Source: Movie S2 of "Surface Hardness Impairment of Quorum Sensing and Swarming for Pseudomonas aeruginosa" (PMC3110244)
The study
The authors grow the bacterium P. aeruginosa on semi-solid agar plates of different agar concentration and ask how surface hardness relates to swarming (group spreading over a surface by flagella in a thin liquid film), to quorum sensing and to production of the surfactant rhamnolipid.

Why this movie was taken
It is one of a pair filming the swarm edge on soft (0.4%) and hard (0.6%) agar; this one is the hard agar. The strain is wild-type, on FAB-glutamate medium, after 40 hours of incubation (swarm plates were kept at 30°C). It is a single panel in phase contrast, with no fluorescent marker, so grey levels do not report any gene or molecule. It was recorded at 15 frames per second for 20 s (300 frames). The microscope had 10× or 40× objectives; which was used here is not stated. A white scale bar is drawn at lower right, but its length is not given for this movie. No clock is printed.

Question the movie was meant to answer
How are the bacteria distributed at the swarm edge on hard agar, and do they move, where and how, over 20 s?

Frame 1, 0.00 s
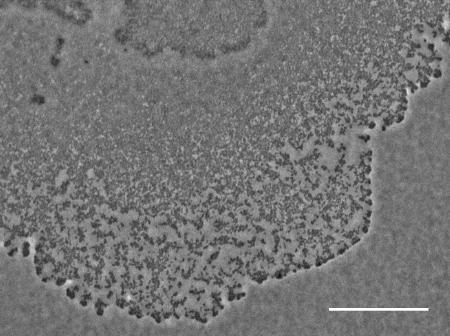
At this edge of a *Pseudomonas aeruginosa* swarm, cells sit in a thin liquid film on agar. In this species, a polar flagellum drives swimming in that film, and secreted rhamnolipid lowers surface tension so the film can spread. Rhamnolipid synthesis is switched on by quorum sensing, so it depends on crowding. Harder agar gives up less water, so the film here is probably thin, and capillary forces may pin cells at its border. The movie asks whether, after 40 hours on 0.6% agar, these cells still move, and where.

The population is now unevenly distributed behind a sharp, lobed front, with no cells visible on the agar beyond it. Compact clumps line the front itself, perhaps held where the film thins to its contact line. Behind them, small clusters are separated by cell-free gaps, and further in they merge into a finely textured, apparently crowded layer. Deeper still, the texture smooths out around a few dark aggregates and a large dark-rimmed patch; this could be a thicker or multilayered region, or cells out of focus, and phase contrast cannot decide between them. A single frame cannot show which cells are swimming, or whether the front is advancing, so motility in each zone remains open.

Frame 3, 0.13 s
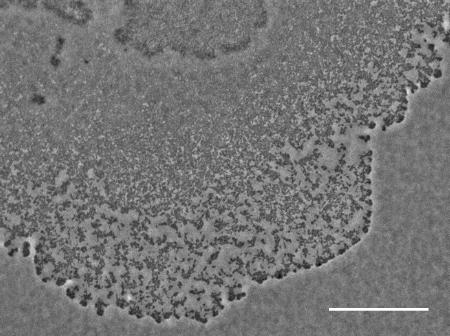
The cells at the front stay put over this first 0.13 s. The clumps lining the border keep their places and shapes, the outline neither advances nor retracts, and the small clusters and cell-free gaps just behind it can be matched one for one. *P. aeruginosa* swimming freely in liquid covers tens of micrometres per second, with straight runs near 59 µm/s in one study (PMC6759568), so even this short interval would carry a cell one or more body lengths. Cells in the outer band are therefore not swimming freely at this moment. Capillary pinning in a thin film, or adhesion within the clumps, would probably explain that, but the movie does not separate the two.

The crowded layer further in shows no clear motion either. Its fine pattern looks different mainly because the video sharpens after its first frame, and what differs beyond that is little more than the flicker seen over the bare agar outside the swarm. Cells packed too finely to be resolved could still be moving there. The deeper aggregates hold position. The interval is too short to test slow spreading of the front.

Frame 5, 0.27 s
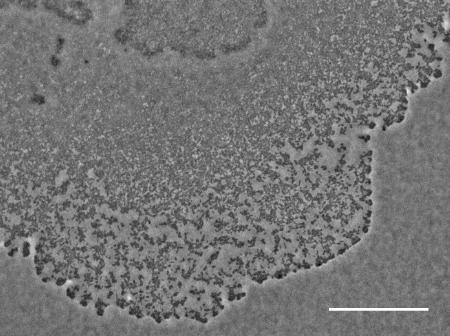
The swarm edge as a whole keeps its cell pattern through 0.27 s. The clumps lining the front hold their places, the border does not advance, and the clusters and gaps behind it can still be matched. Inside the right-hand lobe, where cells are looser and more finely scattered, the same small bright and dark spots also recur from frame to frame, and their flicker is only slightly stronger than that of the immobile clumps beside them.

Flagella-driven swimmers in a pocket of deeper fluid would scramble such a pattern within a few frames, so the lobe's interior cells are probably held as well, by the surface, by the thin film's menisci or by each other. The crowded layer further in likewise keeps most of its fine pattern, with no sign of swimmers crossing it, although cells below the resolution of this image could move unseen. The deep aggregates hold position. Loose packing alone therefore does not mean that cells are swimming, and a slower rearrangement would need a longer interval to show.

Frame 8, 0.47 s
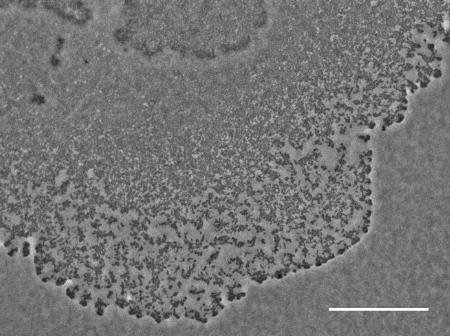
Loose cells in the interior of the right-hand lobe stay nearly where they were across this 0.2 s, like the clustered cells around them. The larger clusters beside them, the small cell-free gap just inside the rim and the clumps along the front can all be matched, and so can the finer pattern between them. Clusters in the lower lobe also keep their places. On this time scale the outer band is uniformly still.

Brownian motion would typically shift a free rod this size by a good part of a micrometre in 0.2 s, and a swimmer by several micrometres. The persistence of the pattern therefore argues strongly against swimming, and suggests that even passive diffusion is curbed, although the unknown scale prevents a firm test of the latter. A film thinner than the cells, with menisci pressing them onto the agar, would probably do this; adhesion between cells could contribute. The front does not advance, and the cells show no shared direction of travel.

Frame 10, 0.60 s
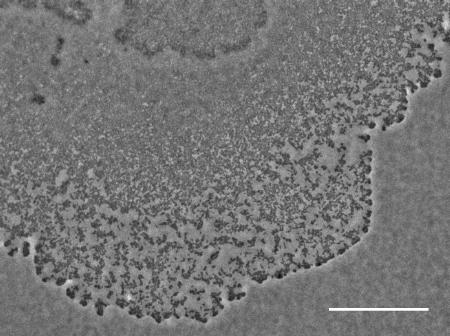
The swarm keeps its arrangement over this 0.13 s, both around the bare gaps near the front and in the crowded layer behind them. Where the two zones meet, the clusters bordering the branched gap keep their places and no cells visibly cross or fill it, and the packed cells a short way inward keep nearly the same fine pattern. Swimmers in continuous deep fluid would be expected to stray into such a gap, so its film is probably too thin for flagellar swimming, with menisci holding cells at its edges; adhesion among clustered cells could contribute.

The half-second seen so far gives no sign that cells swim more freely inward, where a deeper film might have allowed it. The fine texture of a packed layer flickers with video noise, but that flicker hardly exceeds the one over bare agar, and no cell can be followed. Fast movement smaller than the image can resolve is not excluded. The front and deep aggregates remain in place.

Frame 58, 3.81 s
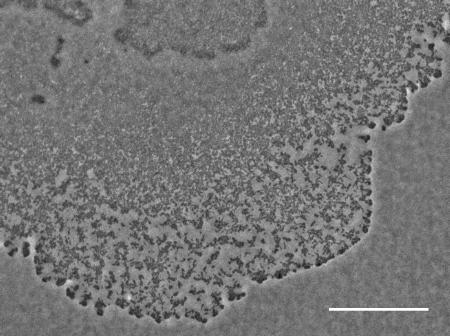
Cells behind the front now show that they do move, but slowly. Over 3.2 s, some 25 times longer than the earlier 0.13 s steps, many small clusters in the outer band change shape or shift by a fraction of their own width, so that roughly a fifth to a quarter of the cluster outline no longer overlaps. The right-hand lobe and the crowded layer change more than this, while the rim clumps change least. The front does not advance, and the larger clusters and the bare gaps, including the branched one, remain recognisable.

This change builds up gradually with time, whereas fast swimmers would scramble the pattern within a frame or two and video noise would not grow at all. It therefore looks like a slow creep of cells that are touching each other or the surface. Even Brownian motion would typically carry a freely suspended rod a micron or two in 3.2 s, so these cells are probably held by the surface, the thin film's menisci or each other. Two small bare islands inside the left part of the crowded layer persist, and cells are not visibly filling them.

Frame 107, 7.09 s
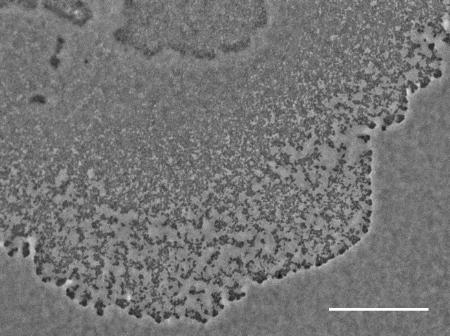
Cells in the outer band keep creeping and regrouping over another 3.3 s while the border itself stays fixed. Just behind the lower-left rim, clusters that were separate at 3.81 s have drawn together into a longer chain. Elsewhere in the lower lobe many clusters have changed shape by a fraction of their width. The rim clumps and the clusters around the branched gap change least, and the front does not advance.

Slow displacement of this kind is compatible with cells pulling themselves or each other with type IV pili. In other work, single *P. aeruginosa* cells twitched at only about 5 to 13 nm/s on average on several polymers (PMC8291582), with brief slingshot moves above about 0.09 µm/s (PMC4263163). Passive rearrangement of the film, or weak flagellar pushing, could look the same. The two bare islands in the crowded layer persist, and the deep aggregates do not drift, so no bulk flow is evident carrying cells toward the edge. The packed cells around the islands also rearrange gradually rather than flickering from frame to frame.

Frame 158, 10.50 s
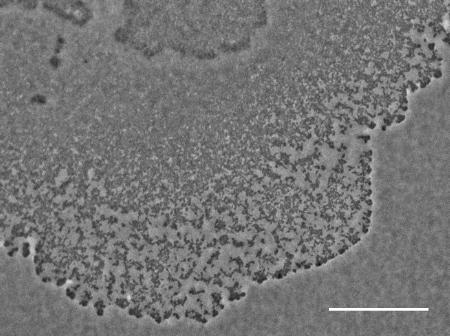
The swarm edge reorganises further over 3.4 s by slow local movement, with no overall displacement. In the lower lobe, one compact cluster just behind the bare patches has loosened and nearly dispersed, while the chain of cells behind the lower-left rim has become denser. The clumps along the front keep their places with small changes of shape, and the front has not advanced.

Inside the right-hand lobe, loose cells rearrange faster than the clusters around the branched gap a short distance away, whose shapes are better kept over the same interval. The difference develops over a second or more, not from one frame to the next, so it is slow shuffling and not swimming. Cells there may be less tightly held, perhaps by a slightly deeper film or weaker contact with neighbours. In the crowded layer, one of the two bare islands has begun to lengthen toward the front, so its neighbours have probably moved slightly aside. Such motion mixes cells locally without pushing the front.

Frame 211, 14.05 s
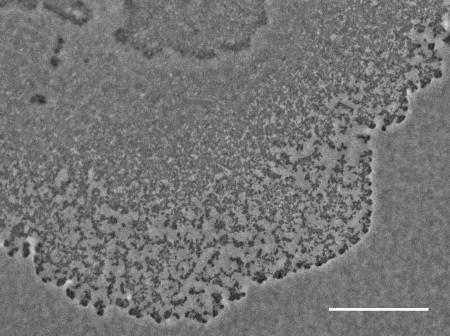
The cells go on regrouping in both the outer band and the crowded layer, always locally. In the lower lobe, cells have lined up into a curved chain along one side of a bare patch, and one rim clump has opened a paler centre without moving. Between the right-hand lobe and the crowded layer's interior, a short cell-free gap already present at 10.50 s has lengthened inland into a thin, straight slit. The new part stays in one place for about a second, so single-frame video noise is unlikely to explain it, but it is faint. Neighbouring cells have probably moved slightly apart, although a small local change in film depth or focus could also reveal such a gap. No stream of cells leaves it.

The right-hand lobe's interior also keeps rearranging, while the clusters around the branched gap change less. The deep aggregates hold their places, but one near the left side has become notched and almost two-lobed, so its cells may be shifting too. The front has not advanced after 14 s. Cells therefore move relative to one another behind a border that is probably pinned, with no visible outward transport.

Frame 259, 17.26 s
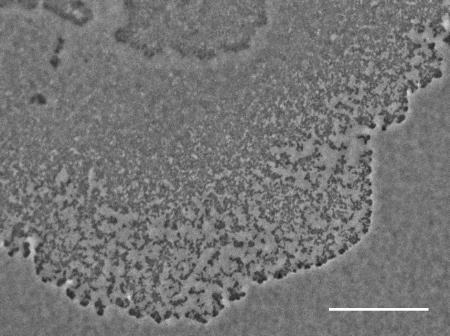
Cells in the crowded inner layer can both part and close up again within seconds, while the front stays fixed. The inland part of the slit seen at 14.05 s has faded and only the short gap at its outer end remains, so neighbouring cells have probably moved back into it; a shift in film depth or focus could also hide so thin a gap. Further left, one of the two bare islands has a clearer, longer cell-free tail pointing toward the front. The tail has built up gradually and keeps its place, so cells there have probably shifted slightly aside. The island itself persists.

In the lower lobe, the curved chain of cells formed earlier persists, while clusters elsewhere in that band continue to shift and change shape. The rim clumps change least and the deep aggregates keep their positions. Small displacements by pushing, pilus pulling or relaxation of the film would explain such changes, though no single cell can be followed. The clusters as a group show no common drift, and local rearrangement is still not carrying cells visibly outward, consistent with a pinned border.

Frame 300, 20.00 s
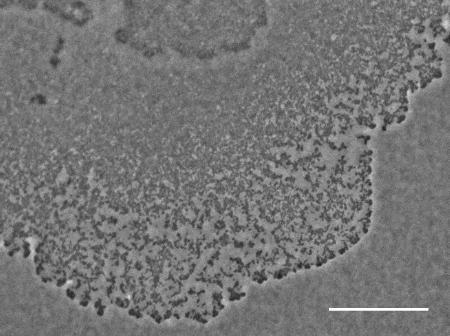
The swarm ends the 20 s recording with its cells still sorted by how freely they shift: least along the rim, more among the small clusters behind it, and most in the right-hand lobe and the crowded layer. In this last 2.7 s the changes are again small and local, such as a thin line of cells joining two clusters behind the lower-left rim. The rim clumps, the branched gap and the deep aggregates can all still be matched, and the front has not advanced. The tail of the bare island in the crowded layer is slightly fainter along part of its length, too little to say that cells have moved back into it.

Over the whole recording, small clusters in the outer band typically shift by less than one cluster width, in no common direction. A front spreading at 1 mm per hour would advance about 5 µm in 20 s, so much slower spreading could go unseen. The simplest explanation is a film too thin for flagellar swimming, pinned at its border, in which touching cells can still creep; adhesion remains possible, and film depth and rhamnolipid were not visible here.

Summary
At this hard-agar swarm edge, *P. aeruginosa* cells keep a layered arrangement: clumps line a fixed front, small clusters and bare gaps lie behind them, and a crowded layer with dark aggregates lies further in. The front does not visibly advance from 0 to 20 s, and no bulk flow is seen.

No swimming is detected in any zone. Over fractions of a second the cell pattern is nearly unchanged everywhere, and what flickers is mostly video noise. Over seconds it changes gradually, by creep. After one second less than about 0.5% of the pattern is lost at the rim, about 1% or less in the outer clusters and 2 to 4% in the right-hand lobe and crowded layer; after 17 s the losses are roughly 10 to 15%, 20 to 30% and 30 to 40%. Small clusters draw together into chains, loosen or change shape, and a slit in the crowded layer lengthens by 14.05 s and has largely closed again by 17.26 s.

Cells therefore rearrange slowly and locally behind a border probably pinned by a thin film. Adhesion could also hold them, and no film depth, surfactant or appendage is visible.

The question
The movie answers it largely. Distribution is clear from the first frame: cells are uneven, clumped at the front, patchy behind it and crowded further in.

Cells do move, but slowly, without common direction, and least at the rim. Small clusters typically shift by less than their own width in 20 s, and no stream carries cells outward. In the companion soft-agar (0.4%) movie, by contrast, the cell pattern just behind the edge scrambles much faster, losing about 10 to 20% within one second. That comparison shows that rapid movement would have been visible at this frame rate, and it fits reduced motility on harder agar, but it rests on one field of each. Fast movement among cells too finely packed to resolve could still be missed, and a slow loss of focus contributes to the changes deep inside. Without a scale-bar length, speeds cannot be given.

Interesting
First, clusters near the front creep and reshape over seconds. This could be pilus-driven twitching, flagellar pushing or film relaxation. I am confident of the movement, not the mechanism. Filming *pilA* and *fliC* mutants at this edge would separate the appendages; tracer beads would reveal flow.

Second, mobility falls toward the border: rim clumps change least, and their outline holds, as if capillary forces confine cells that can still move a little. I am confident of the gradient among the rim, the outer clusters and the lobe, less so of its cause. Adding rhamnolipid or water at the border should release the front if the film confines them, but not if adhesion does.

Third, the dark inland aggregates keep their positions while at least one changes shape; the one near the left side is compact early on, notched by about 10 s and two-lobed by 14 to 17 s. They might be multilayered cell groups in loose matrix, but focus drifts slightly, so confidence is low. Confocal stacks with sparse GFP-labelled cells and a Psl stain would test this.

